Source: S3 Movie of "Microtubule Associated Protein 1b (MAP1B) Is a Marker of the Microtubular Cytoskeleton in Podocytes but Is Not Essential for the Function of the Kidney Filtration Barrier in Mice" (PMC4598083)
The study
Podocytes are cells of the kidney glomerular filter. The authors examine where MAP1B is found in podocytes, how it relates to the cytoskeleton, and whether mice lacking it have altered kidney filters. Part of the work uses an immortalised human podocyte line carrying a temperature-sensitive SV40-T gene: it proliferates at 33°C and differentiates at 37°C.

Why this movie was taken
The authors made podocyte lines stably expressing fluorescent tubulin or actin by lentiviral transduction, as a tool for filming the cytoskeleton live. This is the actin movie, in differentiated cells; no drug treatment is mentioned. The single greyscale panel shows the mCherry signal, reporting tagged actin (brighter = more signal). The caption says "GFP Actin", but the methods and the stated channel indicate mCherry-actin. Widefield live imaging microscope (Nikon BioStation IM), 20x objective, filter Fl2. 67 frames over 16 h 30 min by the printed clock, about 15 min apart; playback 4 frames per second. Printed scale bar 10 µm.

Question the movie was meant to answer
How is actin arranged in living differentiated podocytes, and does its arrangement change over hours?

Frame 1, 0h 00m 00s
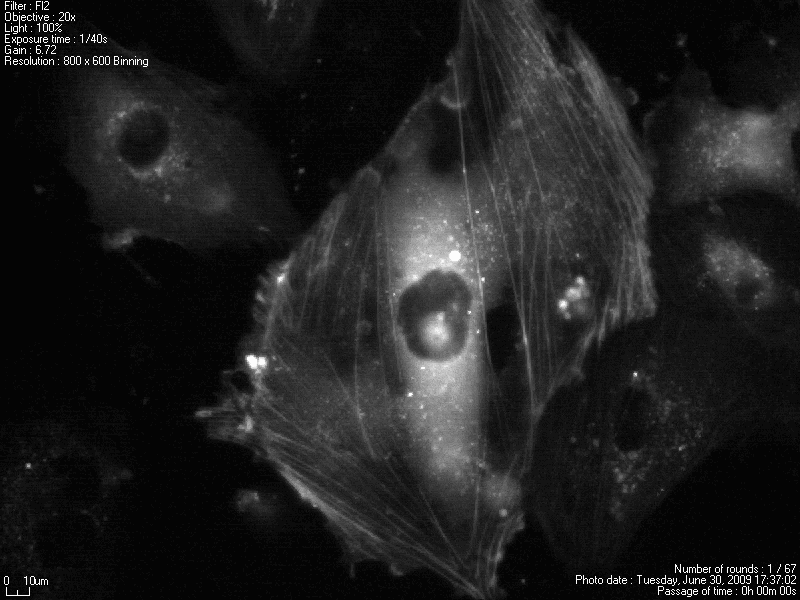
A differentiated podocyte is a large, spread cell that, in the kidney, wraps capillaries with actin-supported foot processes and must hold its shape against filtration pressure. In culture it lacks that architecture and instead builds stress fibres: bundles of actin filaments crosslinked and pulled on by myosin II, typically anchored to the substrate at focal adhesions. Tagged actin joins both these filaments and the soluble monomer pool, so filming asks whether the bundles persist or are rebuilt over hours.

At the start, the central podocyte is well spread and probably under tension. Long, nearly parallel fibres run along its length and others converge on its lower tip, while dense bundles line its margins, some of them gently concave between corners, as expected of a contractile edge held at adhesions. Short spikes on the left margin could be protrusions or retraction fibres; one frame cannot tell. The haze around the nucleus is probably unpolymerised actin in the thickest cytoplasm. The nucleus largely excludes the reporter, except for a bright body that may be a cytoplasmic infolding or intranuclear accumulation.

Neighbouring cells show weaker signal, mostly perinuclear puncta with few clear fibres, probably because they express less reporter. The puncta and bright clumps may be tagged protein in lysosomes or aggregates, rather than actin structures.

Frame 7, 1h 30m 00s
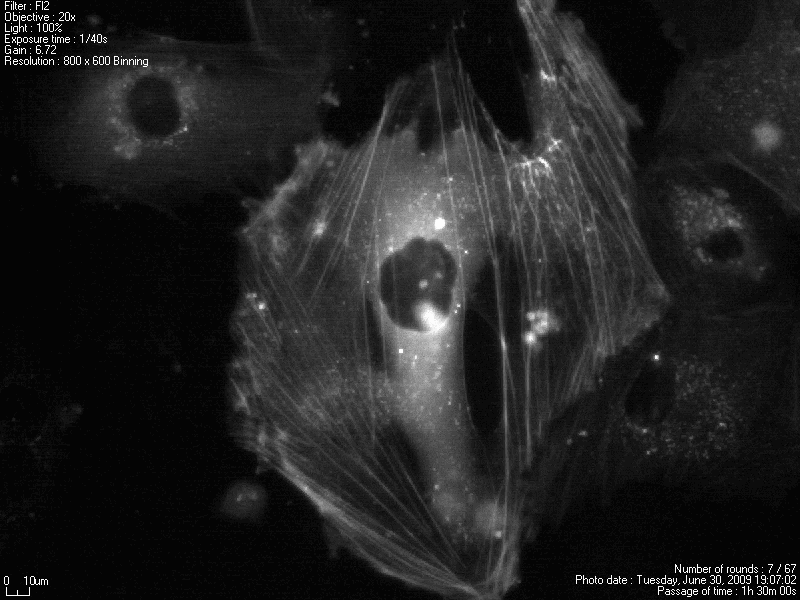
The podocyte is remodelling its edge while keeping much of its stress-fibre scaffold. Over about an hour it pushes a broad, ruffled lamella from its upper-left margin, once gently concave, probably by Arp2/3-driven branched assembly. Below, the spiky corner withdraws and the margin rounds off, so those spikes were more likely retraction fibres or failing adhesions. Meanwhile the nucleus is carried roughly 15 µm toward the upper end, as expected if the long fibres there pull harder on the cell centre than those at the lower tip.

The fastest change comes at that upper end: between 1h 15m and 1h 30m, the sheet opens into a deep gap flanked by surviving fibres. Bright, short, tangled actin appears at its new rim, perhaps bundles that recoiled and compacted after local detachment, though fresh assembly there is possible. The dark area beside the nucleus also elongates between taut fibres, as thinning or a true opening would.

The bright nuclear body now meets the lower nuclear edge and merges with the cytoplasmic signal, favouring an infolding over an isolated intranuclear accumulation.

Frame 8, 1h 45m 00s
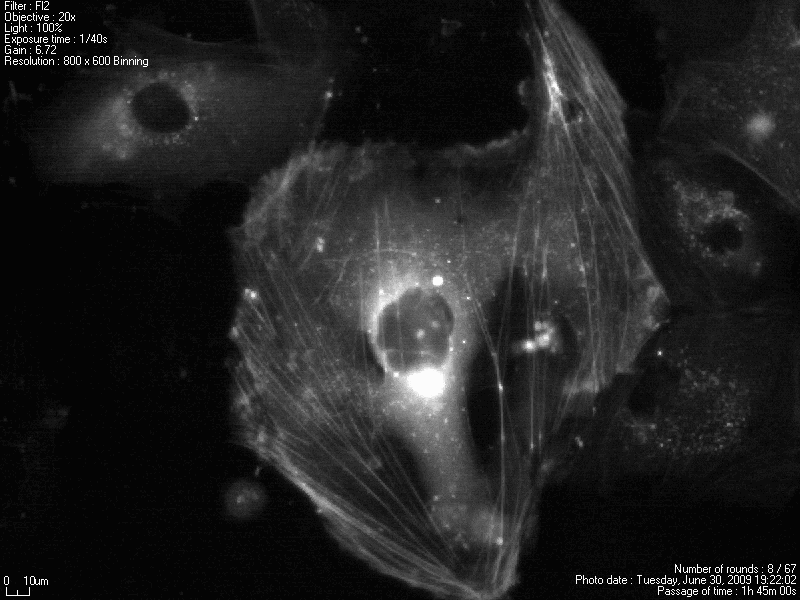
The podocyte loses its load-bearing connections at the upper end, and the tension balance shifts toward the lower tip. The long fibres that flanked the gap disappear within 15 minutes, and the pointed upper tip goes with them, its edge falling back by roughly 50 µm. The nucleus, with the bright spot above it, moves roughly 20 µm toward the lower tip, cancelling its earlier advance, while the lower-left bundles stay largely in place. Such rapid, directed movement fits release of upper anchors followed by myosin-driven recoil, although severing or rapid disassembly of the fibres could give the same result. Short fibre remnants and a faint transverse arc remain above the nucleus, and a fibre beside it is now kinked, as if its tension has been redistributed.

The new margin, near the old floor of the gap, is already continuous and lightly ruffled, probably through new branched actin assembly. The bright tangle leaves the old rim, and actin is now concentrated higher in the surviving arm, perhaps because the tangle was pulled there.

The bright body now lies below the nucleus, so it is better read as a cytoplasmic mass that had indented or overlapped it. Its brightening may reflect thicker, compacted cytoplasm.

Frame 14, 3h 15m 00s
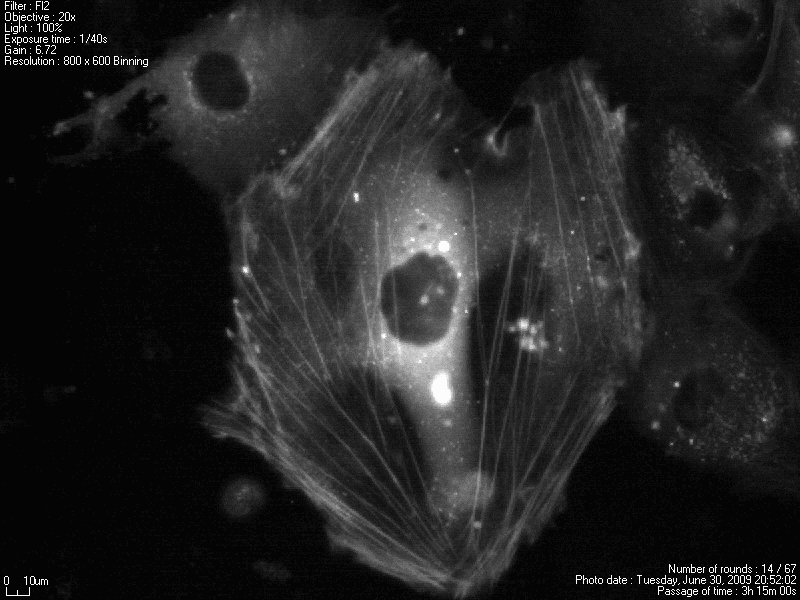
The podocyte is rebuilding its tension-bearing scaffold around a new front. Its upper-left lamella advances some 40 µm and fills with parallel fibres, suggesting that branched protrusion is followed by new adhesions and myosin-bundled actin. Meanwhile the opposite arm tapers to a thin retraction fibre, which is gone by 2h 45m, and the arm shortens, as expected when an old anchor gives way. On the lower right, the notch in the margin fills with straight fibres fanning toward the lower tip.

Between the two lobes a thin sheet spreads outward by about 20 µm behind a concave rim by 2h 45m, but it does not last. It thins, a round hole opens at 3h 00m, and by 3h 15m the bridging rim has broken, leaving a bright hooked remnant, probably recoiled actin.

From about 2h 15m the nucleus drifts roughly 14 µm back toward the new lobe, and the kinked fibre is no longer evident among straight ones, consistent with restored upward pull. The bright mass stays behind as a compact body, so an aggregate or storage compartment now seems likelier than compacted cytoplasm.

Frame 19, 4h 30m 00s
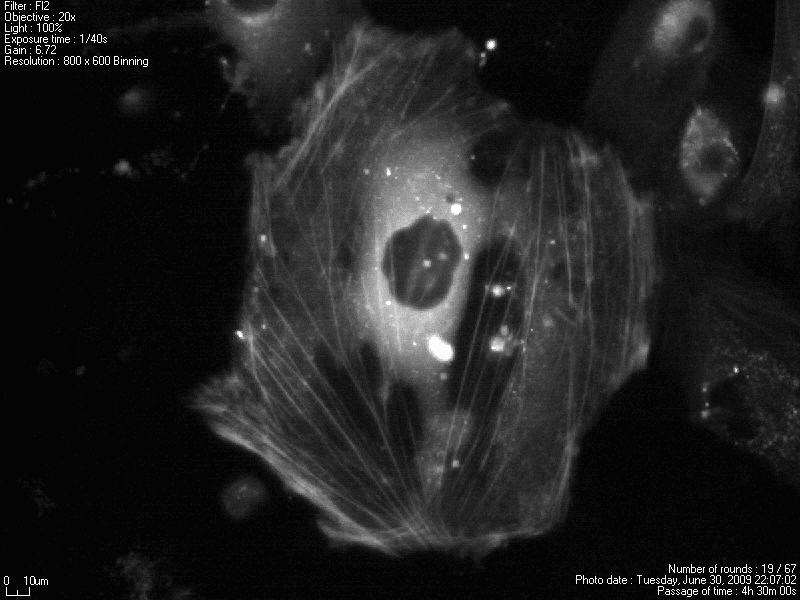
The podocyte heals the notch between its lobes and redistributes its anchorage. A bright curved actin band bridges the notch by 3h 45m, and the space behind it largely fills, leaving a dark, probably thin patch. This could combine purse-string contraction with lamellar spreading; holes through endothelial cells close by Arp2/3-driven lamellar extension while their actomyosin rim mainly limits widening (PMC5490010), which makes spreading the likelier main force here. Over the same period the opposite arm shortens by roughly 25 µm: bright folded actin appears briefly at its outer margin at 4h 00m, and by 4h 15m the edge is smoothly convex, lined by long, curved fibres. This suggests adhesion release followed by new spreading.

The lower-right margin spreads into a new corner as the pointed lower tip withdraws and broadens, while the lower-left corner holds. The nucleus moves another 15 µm or so toward the advancing upper-left lobe. The bright mass now moves with it, so its earlier lag was temporary and it is probably coupled to the perinuclear cytoplasm.

The upper-left neighbour migrates away, its trailing process leaving puncta, probably membrane remnants, on the substrate.

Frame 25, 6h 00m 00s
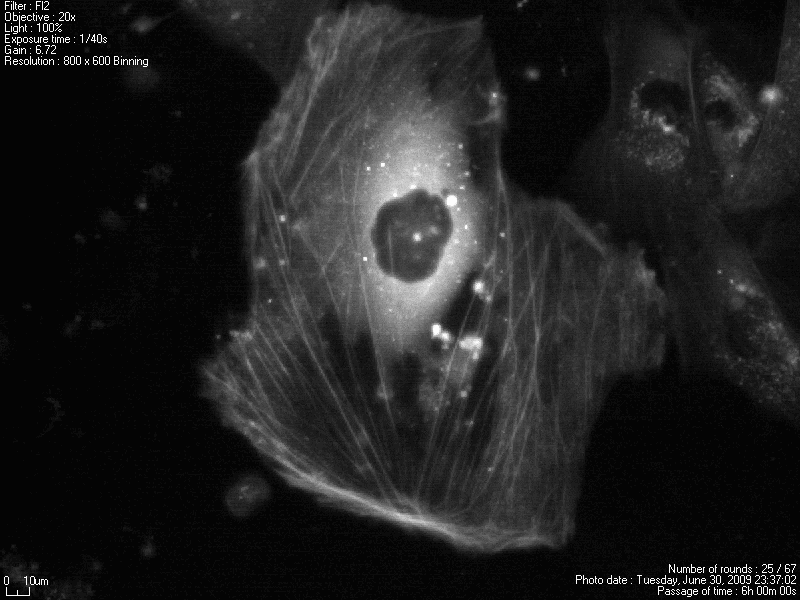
The podocyte continues to shift its anchorage toward the upper lobe, and the arm beside its healed notch gives way in turn. Around 5h 00m actin condenses along the opposite arm's outer edge. Within the next 15 minutes the upper margin there collapses inward by roughly 40 µm, leaving a bright, jagged rim and a corner that still holds. This abrupt change fits local adhesion failure followed by myosin-driven recoil. Contact with neighbours may have contributed, but the movie cannot separate the two.

Repair is slower: by 5h 30m the bright rim has softened, and by 6h 00m the new bay is partly refilled and bordered by taut bundles, suggesting renewed spreading and bundling.

Meanwhile the upper lobe advances and the nucleus follows by about 12 µm. Along the lower edge, the convergence point broadens into a dense, continuous arc between two corners, probably sharing tension among more anchors. The bright perinuclear mass divides into smaller bodies, favouring a cluster of vesicles or aggregates over a single storage compartment.

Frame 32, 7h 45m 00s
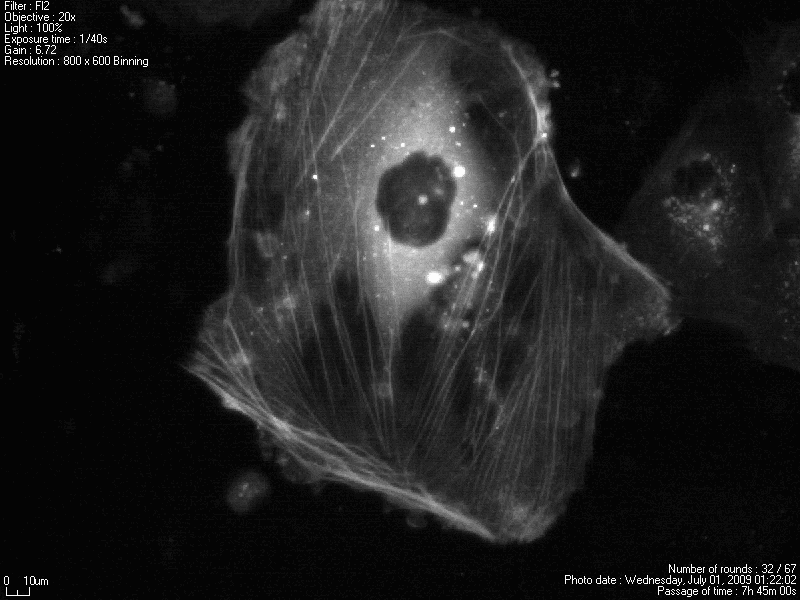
The podocyte closes its collapsed notch and gathers tension into fewer, stronger edge bundles. From about 7h 00m the jagged bay between the upper lobe and the opposite arm becomes a smooth, concave, actin-rich arc, while that arm's broad tip narrows to one corner. This shape fits a contractile bundle slung between adhesions. Long fibres beside the nucleus now converge where the arc meets the upper lobe, probably a heavily loaded junction. Above it, the margin bows outward over a dim, probably thin sheet, suggesting renewed spreading.

The lower edge straightens by 7h 00m and draws inward by about 10 µm along its middle. Small protrusions then lie outside its dense cable, so contraction and local membrane extension coexist there. The upper-left margin also extends ruffled patches beyond its taut fibres.

The nucleus moves steadily another 15 µm or so toward the upper lobe. The bright bodies below it follow and draw closer, supporting coupling to perinuclear cytoplasm, although transport along cytoskeletal tracks is possible.

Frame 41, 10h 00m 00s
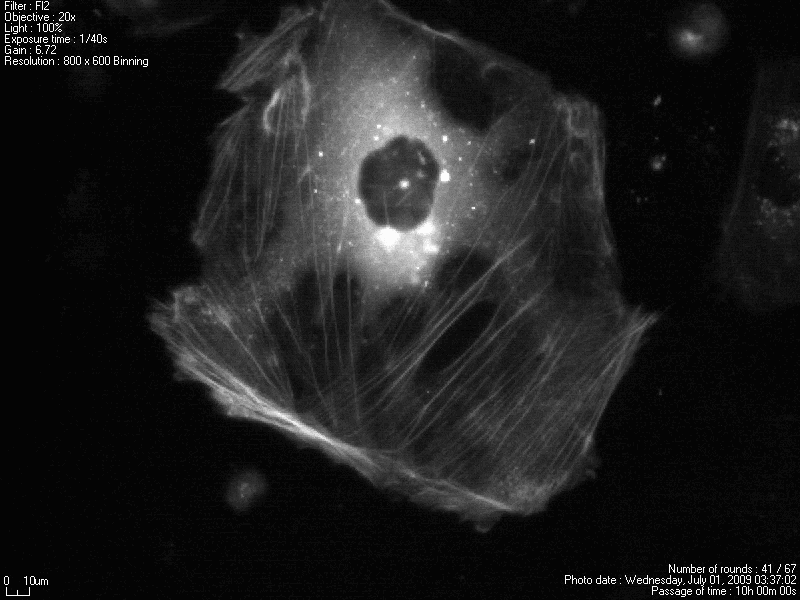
The podocyte loses its contractile side arc, rebuilds that margin within about an hour, and turns its stress fibres toward the side corner. Membrane first spreads beyond the loaded junction, leaving it as an internal node by 8h 30m. By 9h 00m the arc has given way to a jagged bay with bright clumped actin, consistent with cable rupture or anchor release and recoil. The neighbour withdraws over the same period, so lost contact may have contributed.

By 9h 15m the rim is smooth, and a thick concave band at 9h 30m disperses as the bay fills by 10h 00m. The arc was therefore a transient brace, unlike the lower cable, which persists while drawing inward by up to about 10 µm. Lower fibres now run obliquely toward the corner that held, probably by realignment plus new assembly. Between them a long slit opens at 9h 45m, about 500 µm² in area with bright actin at both ends, and has halved by 10h 00m, so the turning fibres may be pulling a thin sheet apart.

The upper-left margin splits into fibre-filled lobes with curled actin, perhaps folds or recoiled bundles. The nucleus advances roughly 10 µm as the bright bodies gather against it, strengthening the case for perinuclear coupling or transport.

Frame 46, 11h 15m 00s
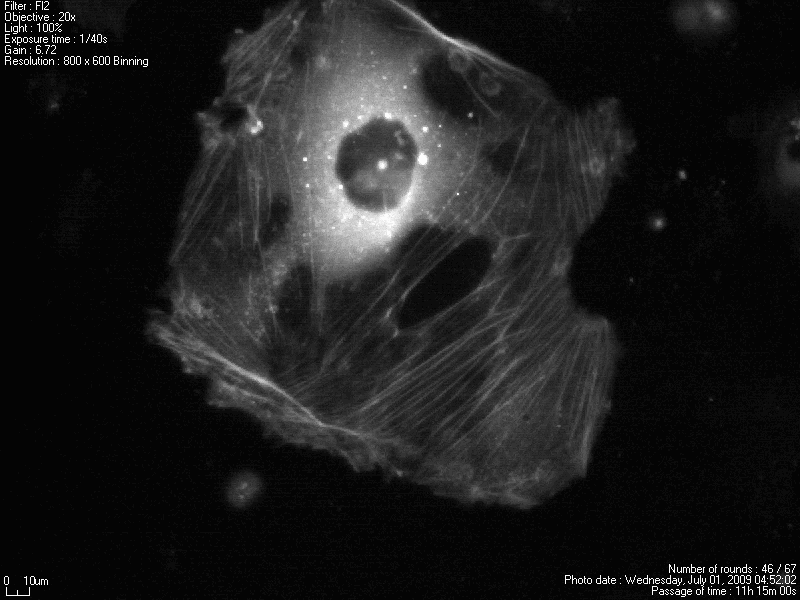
The podocyte gives up the anchors that had held longest and spreads load across a broader fibre field. The side corner is lost by 10h 15m, and from 10h 45m a smooth bay cuts about 20 µm into that margin while the lobe above pushes outward, so retraction and protrusion coexist. The lower cable is not permanent after all: it thins and dims as ruffled membrane spreads beyond it, consistent with unloading and disassembly.

The long fibres below the nucleus shorten to a stub, with a curled actin end at 10h 45m, suggesting lost lower attachment and recoil. Between the oblique fibres the slit closes by 10h 15m, reopens at 10h 30m to about 450 µm² and is nearly gone again by 10h 45m. At 11h 15m an opening of similar size appears some 20 µm nearer the nucleus, with actin nodes at its rim. Each gapes or closes within one 15-minute interval, so tension probably tears a very thin sheet that lamellar spreading can reseal.

The nucleus advances another 12 µm or so as the bright bodies become a diffuse glow. A faint disc now overlies its lower part, perhaps some of this material overlapping it again. The upper margin brightens into a taut cable.

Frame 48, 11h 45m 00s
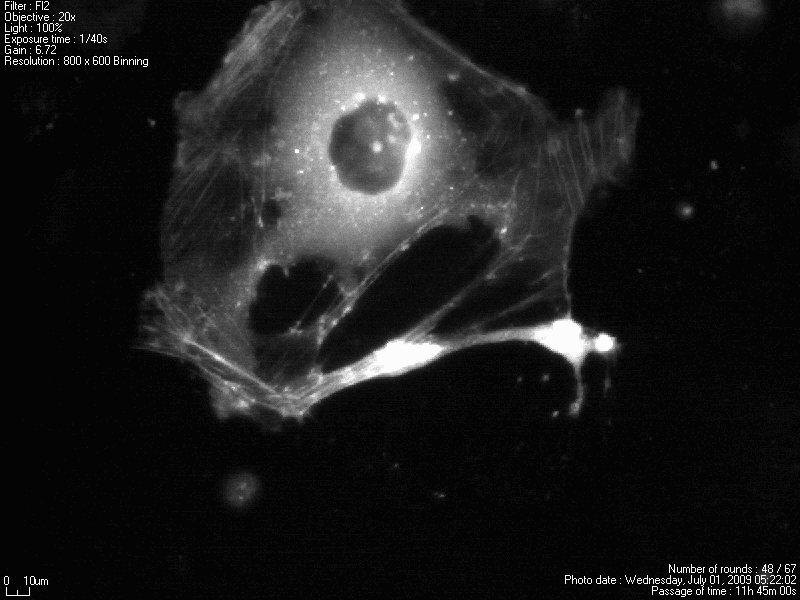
The podocyte loses the anchorage of its whole lower-side lobe, the largest collapse so far. At 11h 30m the fibre fan still spans this lobe, but three openings now lie between the nucleus and the lower margin and the side bay has deepened, so thinning precedes failure. Within the next 15 minutes the lower edge recoils by roughly 60-75 µm, too fast for ordinary edge retraction and consistent with adhesion release under myosin tension. The fan's actin and cytoplasm are swept into a thick cord with two intensely bright swellings. That brightness probably reflects compaction and thickness more than new polymerisation.

Trailing strands and scattered puncta mark the former footprint, probably retraction fibres and membrane remnants. The lower-left corner holds, and the openings enlarge between a few beaded, surviving strands. The upper cable gives way to ruffles by 11h 30m, but a straight, dimmer edge returns by 11h 45m. The nucleus shifts only about 8 µm toward the upper lobe, suggesting that the remaining anchors support the cell body.

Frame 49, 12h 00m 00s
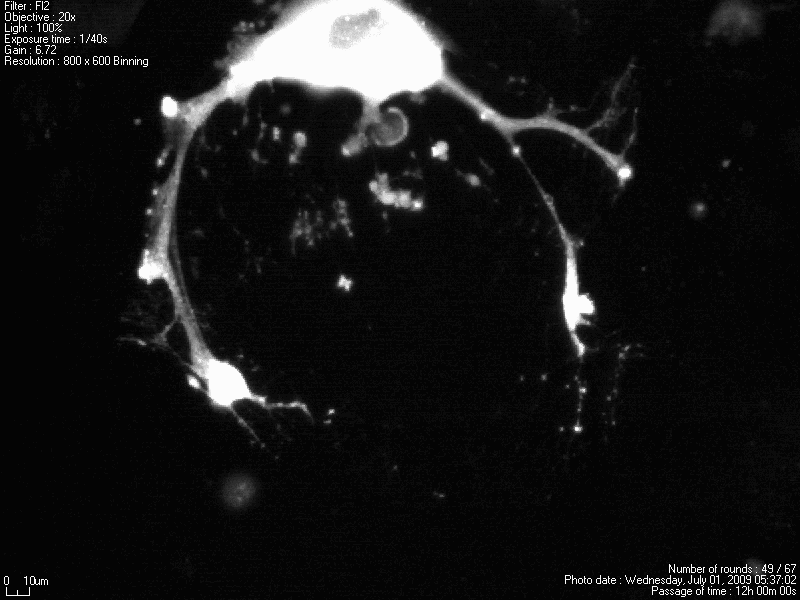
The podocyte collapses almost completely: within 15 minutes its spread sheet withdraws into a compact body at the former upper lobe, leaving processes along its old margins. The nucleus moves roughly 50 µm and looks smaller, as expected when a cell rounds up. The remaining anchors therefore held the cell body only briefly.

Loss of load-sharing adhesions probably let myosin-driven contraction overwhelm the rest. The lower cord has broken, leaving bright masses at both sides, probably its recoiled pieces. Beaded strands still reach the old corners, so peripheral attachments outlasted the interior sheet, while scattered clumps mark torn-off or left-behind membrane and actin.

The intense body mainly reflects thicker, compacted cytoplasm, and saturation hides any fibres there. A ring-like body beside it may be a bleb or vesicle. The dark nucleus argues against mitotic rounding, but migratory rear collapse, light-induced injury and early death remain possible; respreading would favour the first.

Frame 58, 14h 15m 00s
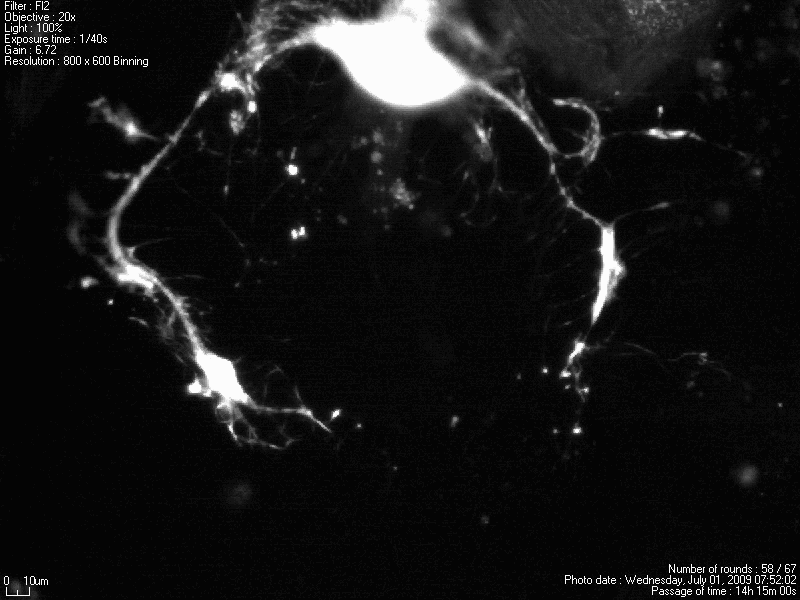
The podocyte stays contracted, but its stranded processes come alive with fine branching rather than simply withdrawing. By 12h 30m its body is narrower and rounder-bellied. The smooth cords left by the collapse have thinned into beaded strands bearing side filaments, some in places where nothing was visible at 12h, including a branched network below the body. This suggests filopodia-like growth, though exposed retraction fibres may contribute. Such activity shows that actin and membrane can still rearrange, but it does not decide between injury and migratory collapse, and no respreading supports the latter.

Change is then slower. The side branch reorganises into a thick hook, and an outer fragment of it persists beyond. The left strand bows roughly 20 µm outward, and the opposite bright mass becomes a spindle and also shifts outward, so side attachments are probably pulling on them.

Some of the left-behind material comes loose: a lone clump that had stayed in place since the collapse is gone from its spot by 13h 30m, when a similar one lies about 30 µm away on bare substrate, while the cluster nearer the body fades by 14h 00m. A dim neighbour advances toward the body. Saturation now hides the nucleus, so its earlier evidence against mitotic rounding cannot be followed.

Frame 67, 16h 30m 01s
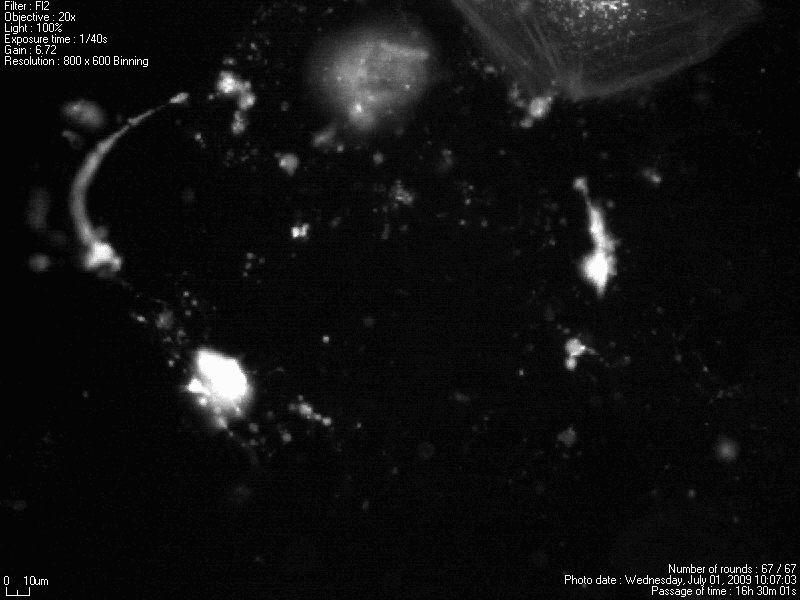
The podocyte most likely dies, ending the contracted state in two steps. Until 16h 00m change is slow: the body stays intensely bright, but the fine filaments below it become rows of puncta and the side hook folds into a loop. By 16h 15m the body has let go of both side processes and rounded into a still intensely bright ball, about 37 µm across, and the left strand has begun to break. Its blurred halo suggests that it stands taller or has lifted off the substrate. Fifteen minutes later a disc of similar size remains, dim and grainy. So abrupt a loss of signal after rounding fits membrane rupture releasing soluble actin, probably late apoptosis or necrosis; loss of the bright body, leaving a remnant, is the alternative.

The severed pieces round up or bow, yet several remain bright, probably as sealed fragments retaining actin. The neighbour advances and keeps sharp stress fibres converging on its tip, and podocytes in the companion tubulin movies, printed with the same start time, stay spread to the end. The failure is therefore local; this cell's stronger reporter expression may have made it more light-sensitive.

Migratory collapse and mitotic rounding are unlikely, with no respreading or daughters. The early remodelling still shows dynamic actin, but the final hours may reflect injury.

